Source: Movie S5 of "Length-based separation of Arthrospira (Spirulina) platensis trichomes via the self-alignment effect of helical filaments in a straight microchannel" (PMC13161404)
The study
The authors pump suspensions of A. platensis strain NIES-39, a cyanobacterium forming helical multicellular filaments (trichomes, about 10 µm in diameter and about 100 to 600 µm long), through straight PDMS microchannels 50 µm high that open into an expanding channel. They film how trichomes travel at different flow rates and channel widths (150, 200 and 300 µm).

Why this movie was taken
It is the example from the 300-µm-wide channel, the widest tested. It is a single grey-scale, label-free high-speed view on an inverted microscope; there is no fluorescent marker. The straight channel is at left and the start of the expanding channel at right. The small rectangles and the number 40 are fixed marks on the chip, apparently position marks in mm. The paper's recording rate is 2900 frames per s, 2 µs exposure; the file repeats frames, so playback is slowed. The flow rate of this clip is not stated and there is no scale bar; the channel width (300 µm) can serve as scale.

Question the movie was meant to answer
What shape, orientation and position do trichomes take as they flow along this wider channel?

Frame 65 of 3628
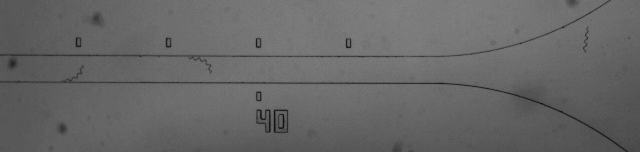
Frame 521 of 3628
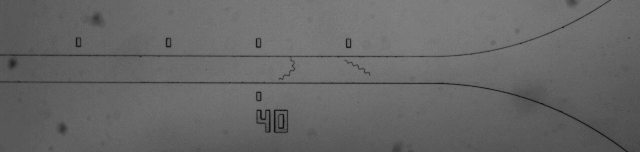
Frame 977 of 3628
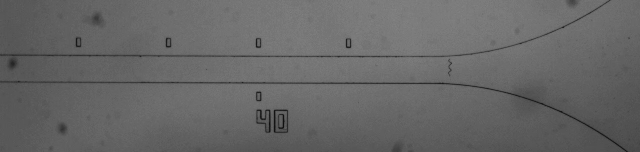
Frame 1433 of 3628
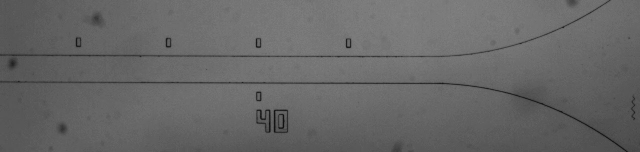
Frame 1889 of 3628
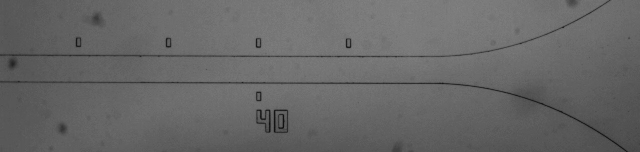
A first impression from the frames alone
Bending may be set by reaching a thin side-wall layer, not by a critical filament length. Seen: short trichomes near 200 µm stay straight (frames 932, 977, 2175), and hooks have a nearly crosswise part across the channel with the bend concentrated toward the wall-side arm (frames 65, 2486, 3257, 3625). Established: in a channel six times wider than deep, the flow across the width is nearly flat in the middle and falls mainly within about one channel depth (50 µm) of each side wall; it is not a broad parabola. Inference: a filament inside the flat region meets little in-plane shear whatever its stiffness, and longer ones bend because their ends reach the wall layers. This competes with the notes' idea that drag builds up with length until the wall of the cell row gives way. The two read very differently as cell mechanics: only the second reports wall stiffness.

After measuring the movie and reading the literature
Reaching the wall barely bends short filaments
In one movie, six of six short spiral cyanobacterial filaments stayed nearly straight with an end close to the channel wall, where 15 of 16 longer ones were clearly bent, so length matters as well as touching the slow layer of flow beside the wall.

Several tests this question needs could not be run: other flow rates, the 150-µm channel, filament depth, a force model, and matching on tilt and far-end distance. The cause is therefore inferred.

The first reader proposed that trichomes in the 300-µm channel bend because their ends reach a thin slow layer at the side wall, and not because they exceed some length.

The shapes are largely as described. Four of four tracks near 200 µm are almost straight (6-15°), and hooks have a nearly crosswise far arm. Where the bend sits is mixed. In 10 of 11 one-wall hooks the far end is bent more than the wall end, with the peak about 78 µm from the wall. In four long trichomes near both walls, the end nearer a wall is bent more.

The fluid mechanics is sound: the calculated mid-depth speed is 96% of the centre value 50 µm from the side wall, and the paper plots the same profile. Reach matters too. In Movie S1, long trichomes clear of the walls have a median bend of 6° against 63° near a wall, although they also lie more along the flow.

But reach is not sufficient. With the near end 20-33 µm from the wall, 6 of 6 short tracks bend 9-22°, while 15 of 16 tracks of 255-345 µm bend at least 30°. In 21 steadily oriented tracks bend follows length after allowing for both end distances (partial rank correlation 0.83). Far-end distance still counts (-0.51). Over all 29 tracks the contrast is weaker: 0.55 for length, -0.30 and -0.25 for near and far ends.

Two individuals show that bending also changes at constant length. A 394-µm trichome is C-shaped in some frames and straight in others, including two frames with both ends in the wall layers. A 282-µm trichome travels straight along the middle, kinks by 75° in one frame with its ends about 60 µm from the walls, then relaxes. These bends are reversible.

In Movie S1 trichomes near a wall bend more with length (12, 18, 32, 63° from 180 to 420 µm). The longest bin does not follow, frames are not independent, and the gradual rise argues against a sharp critical length.

The source paper already attributes bending to uneven shear on sufficiently long trichomes, maps patterns by L/w, and shows unbent crosswise trichomes in this channel, some beside the wall. The only addition here is bend at matched wall distance, in one movie. It keeps the wall layer but rejects "not length".

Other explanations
Rival 1: reach alone sets bending (about 15%). For: calculated speed is 96% of the centre value 50 µm from the wall and 79% at 25 µm (paper's Fig. 7c); trichomes clear of the walls and lying along the flow are straight in S5 (tracks 24 early, 25) and mostly in S1 (6°, n=21 frames); far-end distance keeps a partial correlation of -0.51. Against: 6 of 6 short tracks at matched near-end reach, and one long trichome straight with both ends in the layers.

Rival 2: a sharp critical length, as for wall yielding (about 10%). For: 6 of 6 near-wall tracks below 250 µm are at or below 22° and 21 of 22 above 265 µm are at least 29°. Against: two individuals switch between straight and bent at constant length, so the bends are reversible; Movie S1 rises gradually at 12, 18, 32 and 63°.

Rival 3: short filaments only look straight through resolution or helix phase (about 5%). Against: equally coarse tracks of 269-285 µm have median kinks of 29-60° (8 of 8). A synthetic-helix test was not run.

Equal-length bins bend less in the 200-µm than the 300-µm channel (18° against 36°; 32° against 57°), the reverse of simple reach, but flow rates are unstated, tilts differ and the wall-distance cut-offs differ (30 and 35 µm).

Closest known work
Nearest: PMC13161404, the source (opened). Same: plug profile, wall shear, sufficient length and L/w. Left as new: only the per-filament bend measured at matched near-end wall distance, in one movie.
PMC5687761 (opened, passages): bending, buckling and migration of hydrogel nanofilaments in a 200-µm-wide microchannel, related to position, deformation and length. Different: very soft filaments, oscillatory flow, central zone only.
PMC5945045 (opened, passages): Arthrospira stiffness; helical trichomes have a median persistence length of 37 mm and modelled rigidity up to about 2e-16 N m². No channel-flow bending.
PMC9326267 (abstract only): bending stiffness of other filamentous cyanobacteria in a microfluidic flow device.

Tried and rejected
Quartic-curve turning angle: too noisy on short helices (SD up to 98°), replaced by half-to-half line fits. Wrong wall rows, corrected in a check. A check failed on syntax, rerun as a check. Fixed-distance against fixed-fraction bend position: undecidable (narrow length range, 160-µm window). Ten Movie S1 detections with both ends at least 40 µm from the walls and kinks above 25° would count against reach, but were not checked by eye and may be overlaps or fragments, so were not used. Movie S4: not measured; the last crop missed the upper channel wall.

